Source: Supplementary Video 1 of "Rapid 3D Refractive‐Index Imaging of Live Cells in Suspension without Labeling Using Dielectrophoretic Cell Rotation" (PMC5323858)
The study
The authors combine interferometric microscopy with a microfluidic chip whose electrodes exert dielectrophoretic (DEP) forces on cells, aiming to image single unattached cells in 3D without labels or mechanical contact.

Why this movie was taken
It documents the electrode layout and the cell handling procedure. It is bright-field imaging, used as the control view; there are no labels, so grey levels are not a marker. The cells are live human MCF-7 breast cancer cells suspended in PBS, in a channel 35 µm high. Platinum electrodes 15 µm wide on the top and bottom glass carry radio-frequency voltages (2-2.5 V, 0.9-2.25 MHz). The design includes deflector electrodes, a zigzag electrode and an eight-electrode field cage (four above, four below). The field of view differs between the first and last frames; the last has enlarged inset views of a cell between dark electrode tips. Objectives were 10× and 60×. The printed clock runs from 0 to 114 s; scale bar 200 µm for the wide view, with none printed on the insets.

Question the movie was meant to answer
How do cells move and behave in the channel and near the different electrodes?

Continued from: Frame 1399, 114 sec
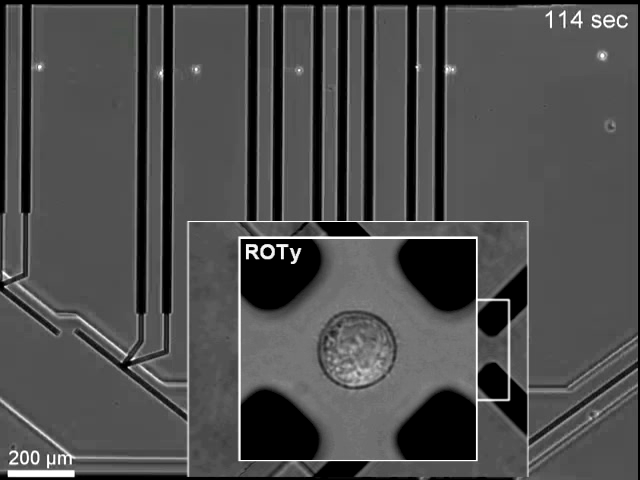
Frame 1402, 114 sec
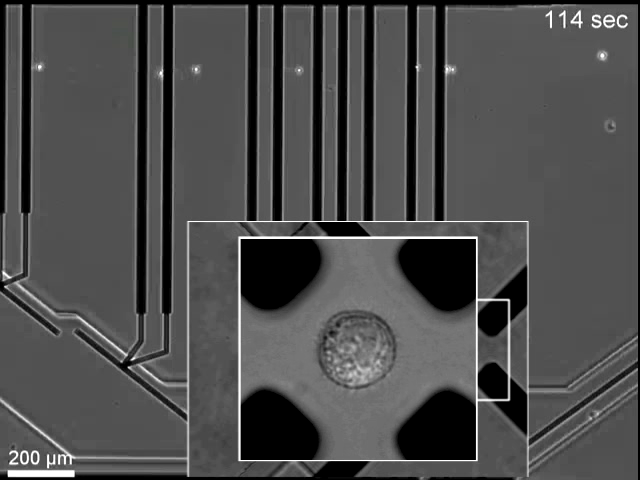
The trapped MCF-7 cell has stopped turning about the second axis as "ROTy" disappears, and the cage still holds it. A row of dark granules near the upper upstream rim, the bright patch upstream of centre and the coarse granules below keep nearly the same arrangement, moving by about 0.1 µm. At its previous pace the cell would have turned by about 30 degrees in this interval, so an unseen whole turn is not a concern. As after "ROTx", this fits torque being switched off and fluid drag halting the cell almost at once, though a cut remains possible.

The rim becomes fainter, fuzzier and finely bristled while the interior hardly moves. The same weakening of the rim followed the end of "ROTx". A slight height change when the rotating drive stops could bring surface projections into view, and a focus change could too, so a fuzzy rim does not by itself mean that the cell has turned. The cell's centre has barely moved so far. It stays round, with no obvious blebs.

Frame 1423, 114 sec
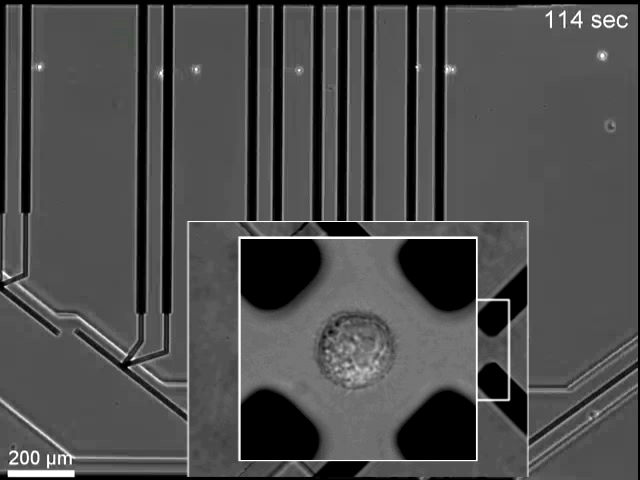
The trapped MCF-7 cell is now clearly at rest in the cage. The dark granules near its upper upstream rim, the ring-like bodies around its centre and the bright coarse granules below keep nearly the same arrangement throughout, over more than half the time that one turn took before. This supports the view that the "ROTy" torque is off.

The cell appears to move about 0.3 µm upstream early on and then stays there, while its rim remains finely bristled. A similar small upstream step and fuzzier rim followed the end of "ROTx", and the cell had moved the other way, with a sharper rim, when each rotation began. Turning off the rotating drive could therefore let the cell settle at a slightly different balance of negative DEP and drag, perhaps at another height that brings microvilli or retraction fibres into focus. A focus change alone could explain the rim, and part of the apparent step. The cell stays round, clear of all four tips and without obvious blebs.

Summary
Detached MCF-7 cells are passive, rounded bodies: flow drags them while the radio-frequency field pushes them. In conductive PBS, an insulating membrane should make them less polarizable than the medium, so negative dielectrophoresis repels them from electrodes. From 0 to 47 s, sparse cells drifted at about 20 µm/s and turned along a deflector rather than crossing it. At the junction they crossed whichever upstream arm lacked a pale line, and this pattern swapped at about 31, 39, 43 and 46 s. Two cells were thus let one by one into the lower outlet; most others went to the upper branch. The leader shifted across the stream along a marked deflector and stopped in a zigzag notch by 87 s. The follower crossed the same deflector after its line vanished at about 100 s and filled another notch by about 105 s.

After the clock stopped at 114 s, the enlarged view showed both stopped short of the metal, then released one after the other. They slid along the cage's upstream arms at gaps of roughly 7-9 µm, and the second entered the cage. A centred cell, perhaps that one, then made nearly six turns during "ROTx", rested, made about four and a half turns about a perpendicular axis during "ROTy", and rested again. It stayed round, without obvious blebs, though viability was untested.

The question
The movie answers clearly how cells move and largely why. They follow the flow but turn along marked deflectors, stop upstream of the zigzag (87-114 s), pass it on release, and skirt the cage arms. The same electrode turned the leader while marked and let the follower pass once plain. This is close to an on-off comparison and favours switched negative dielectrophoresis over flow alone. However, the pale line is only assumed to mean an energised electrode and may be drawn in, and there is no voltage readout or measured flow. In another chip, turning off one electrode likewise releases a cell held by negative dielectrophoresis [PMC6771916]. The later insets show one cell held within about 0.6 µm while it spins about either of two axes. Rotation rates cannot be read from a stopped clock, the first cell's cage passage was not seen, and only a few cells were followed closely.

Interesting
First, the granules and ring-like bodies turned with the cell, and their arrangement matched as well after four turns as after one. The cytoplasm is probably coupled mechanically to the cortex, with little internal slip. I am fairly sure of the rigid turning, less of the cause; tracking labelled lysosomes and nucleus during rotation, with and without actin or microtubule drugs, would test it.

Second, the rim sharpened and the cell shifted downstream by about half a micrometre when each rotation began, and the reverse followed each stop. The rotating drive may set a slightly different trap position or height. During rotation the rim also became bristled at the same phase of each later turn, perhaps because microvilli or retraction fibres cover the surface unevenly. Confidence is moderate for the shift and low for the projections; refocusing through the cell with the drive on and off, and a membrane dye, would decide.

Third, grouping did not always mean adhesion. One doublet tumbled as a unit, but the pocket cluster formed from arriving cells and split again from about 48 s, and a three-body clump formed at about 105 s when faster cells caught up with a slow one, then began to separate by 114 s. Most contacts may be too brief or weak for E-cadherin junctions, while the doublet may keep an older one. My confidence is low; comparing doublet separation under controlled shear with and without calcium or E-cadherin-blocking antibody would test it.

